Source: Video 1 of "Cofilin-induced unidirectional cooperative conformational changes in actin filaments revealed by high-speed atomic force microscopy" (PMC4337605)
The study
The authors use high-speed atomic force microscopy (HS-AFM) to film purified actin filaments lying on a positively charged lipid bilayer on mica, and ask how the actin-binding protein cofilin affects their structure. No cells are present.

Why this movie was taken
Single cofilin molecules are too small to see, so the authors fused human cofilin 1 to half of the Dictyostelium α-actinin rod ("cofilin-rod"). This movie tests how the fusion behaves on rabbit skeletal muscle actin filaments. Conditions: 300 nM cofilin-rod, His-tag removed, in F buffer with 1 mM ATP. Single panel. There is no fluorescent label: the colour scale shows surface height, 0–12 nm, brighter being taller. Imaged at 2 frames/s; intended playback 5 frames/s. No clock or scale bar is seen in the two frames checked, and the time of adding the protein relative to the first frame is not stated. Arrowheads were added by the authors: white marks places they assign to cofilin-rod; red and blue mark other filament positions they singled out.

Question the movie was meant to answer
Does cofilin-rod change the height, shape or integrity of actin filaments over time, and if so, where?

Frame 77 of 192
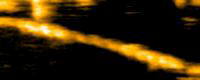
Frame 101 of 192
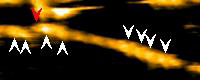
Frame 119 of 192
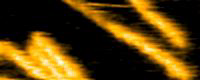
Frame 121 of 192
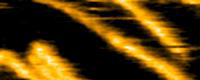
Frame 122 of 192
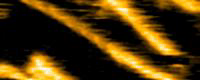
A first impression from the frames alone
Filaments break inside decorated stretches while visible decorated-bare borders survive. Severing is usually placed at boundaries between decorated and bare actin. Here the borders with the thin stretch stay intact for many seconds, yet the breaks fall between assigned cofilin-rod sites, with sites on both sides. One or a few empty positions, or two clusters whose altered twists do not match in phase, could make a junction weaker than an ordinary border. Single subunits are not resolved.

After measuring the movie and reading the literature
Actin breaks inside cofilin patches: already reported
In this movie actin filaments snap inside cofilin-coated stretches at three clean sites, but at least three breaks also occur at coat edges, and the authors already counted and explained both kinds.

Two tests come first because they went against broader claims. The border-survival claim fails: this movie has three border breaks. And the extra pattern that I looked for, edge growth before a cut, is clear in only 3 of 13 in-cluster cuts.

Cofilin coats actin in patches, making the filament taller and its half-helices shorter. The first reader saw filaments break inside such patches while patch borders seemed intact.

The inside breaks are real, three of them clean. In field 2 the filament carries raised peaks 25-29 nm apart, against about 36 nm in the thin stretch, and opens between two tall peaks at frame 101. Field 3 breaks between frames 136 and 137, leaving two raised peaks on one piece. Field 4 breaks at frame 188 with a marked site on the surviving side and several on the lost one. Pieces separate and persist, away from the splices.

The two borders facing the thin stretch in field 2 do stay put. But field 1 has two border breaks. One rejoins, then re-opens and is re-marked as an inside break. In field 2 the outer border of the right-hand patch is notched from the start and open by frame 109.

All this is in the source paper. Its Figure 6D counts roughly 147 cuts inside clusters and 114 outside (my reading of the bars), and the text gives about 60% inside, mostly in end half-helices. A figure supplement shows this very cut. The authors propose empty sites near cluster ends, or one strand lagging the other, close to the first reader's ideas. Neither cause can be tested here, because single sites are not resolved. Similar cuts with rod-free cofilin show that the rod is not required.

What might be added is small. In fields 3 and 4 and in Video 6 the patch edge stepped outward before the break, which fell at or one half-helix inside the old edge. In field 2 the outward filling was gradual. In nine of ten further cuts, counting nine in Videos 9 and 10 and one in Video 6, the step was absent or ambiguous; some edges retreated. An uncut edge in field 4 stepped at the same moment. Contacts with other filaments sit at two of the three clean cut sites. The timing is seen; any causal role is untested.

Next step: score edge steps before each cut against matched uncut edges, blind to outcome, with S1 marking polarity.

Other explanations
1. Recently outgrown edge stays weak (buried boundary cut): about 12% as a general contributor. For: clear in fields 3 and 4 and in Video 6 (edge 168 to 148 px in frames 96-102, break at the old edge by 116); gradual in field 2. Against: 9 of 10 further cuts lack a clear step, with Video 10 seq 4 ambiguous; some edges were stable (Video 10 seq 3, Video 9 seq 10) or retreated before the cut (Video 9 seqs 5, 6; Video 10 seq 1). In field 4 another edge stepped 128 to 140 px at the same time without a cut there. Post hoc.
2. Load from contacts or the tip: 15-20% as a contributor. For: a filament end touches the field 2 cluster at the cut, and other filaments meet beside the field 4 cut. Against: no contact before the field 3 cut; the legend of Video 11 reports no severing without cofilin or at 10 nM, though at a slower frame rate, so tip load is not matched.
3. Rod-specific: under 5%. Same class of cut with rod-free cofilin, tagged and untagged.
4. Out-of-phase fusion of two clusters: under 5% for fields 2-4; no gap between two clusters was seen to fill at those cuts. Not excluded before filming.
5. Scan or splice artefact: excluded for fields 2-4; pieces separate and persist, and the splices (52-53, 118-119, 156-157) are elsewhere.

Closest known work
Nearest: PMC4337605 (the source; opened): same observation, classification and proposed causes. New after it: only the unproven timing of edge growth before some cuts. PMC11296705 (opened at 'sever' passages): HS-AFM follow-up that places severing at or near the cofilactin-bare boundary when the shortened bare half-helix is not filled promptly; differs by putting weakness on the bare side. PMC7961102 (opened in part): simulations of fast and slow severing boundaries; no in-cluster cuts in passages read. PMC5945598 (opened in part): model in which severing needs incomplete contacts on both strands; compatible with cuts near an edge, no movies of it. PMC5505869, PMC10949937 (not opened; search openings only).

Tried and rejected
Came out against: (1) 'borders survive' - 3 border breaks in Video 1. (2) Growth-before-cut as a rule - 9 of 10 further cuts lack a clear step; my earlier '3 of 3' for Video 1 is narrowed to 2 clear and 1 gradual. (3) Thinning at the field 2 cut before fracture - none; trough 534-684 with no steady fall. (4) A bare normal-length half-helix at that cut - none (27 nm).
Method limits: the first edge detector missed the field 4 step, so it was replaced by a trough-envelope detector, which recovers fields 3, 4 and Video 6; it fragments on noisy sequences (Video 10 seqs 2 and 4), which are weak negatives. Field 4 height near x 60 may include contact from the neighbouring filament.
Could not be run: blinded matched-edge base rate, polarity (no S1 here), single-site occupancy, force control at equal frame rate. Four Video 9-10-12 cuts (Video 9 seqs 1, 2, 7 upper filament; Video 12) were not measured.

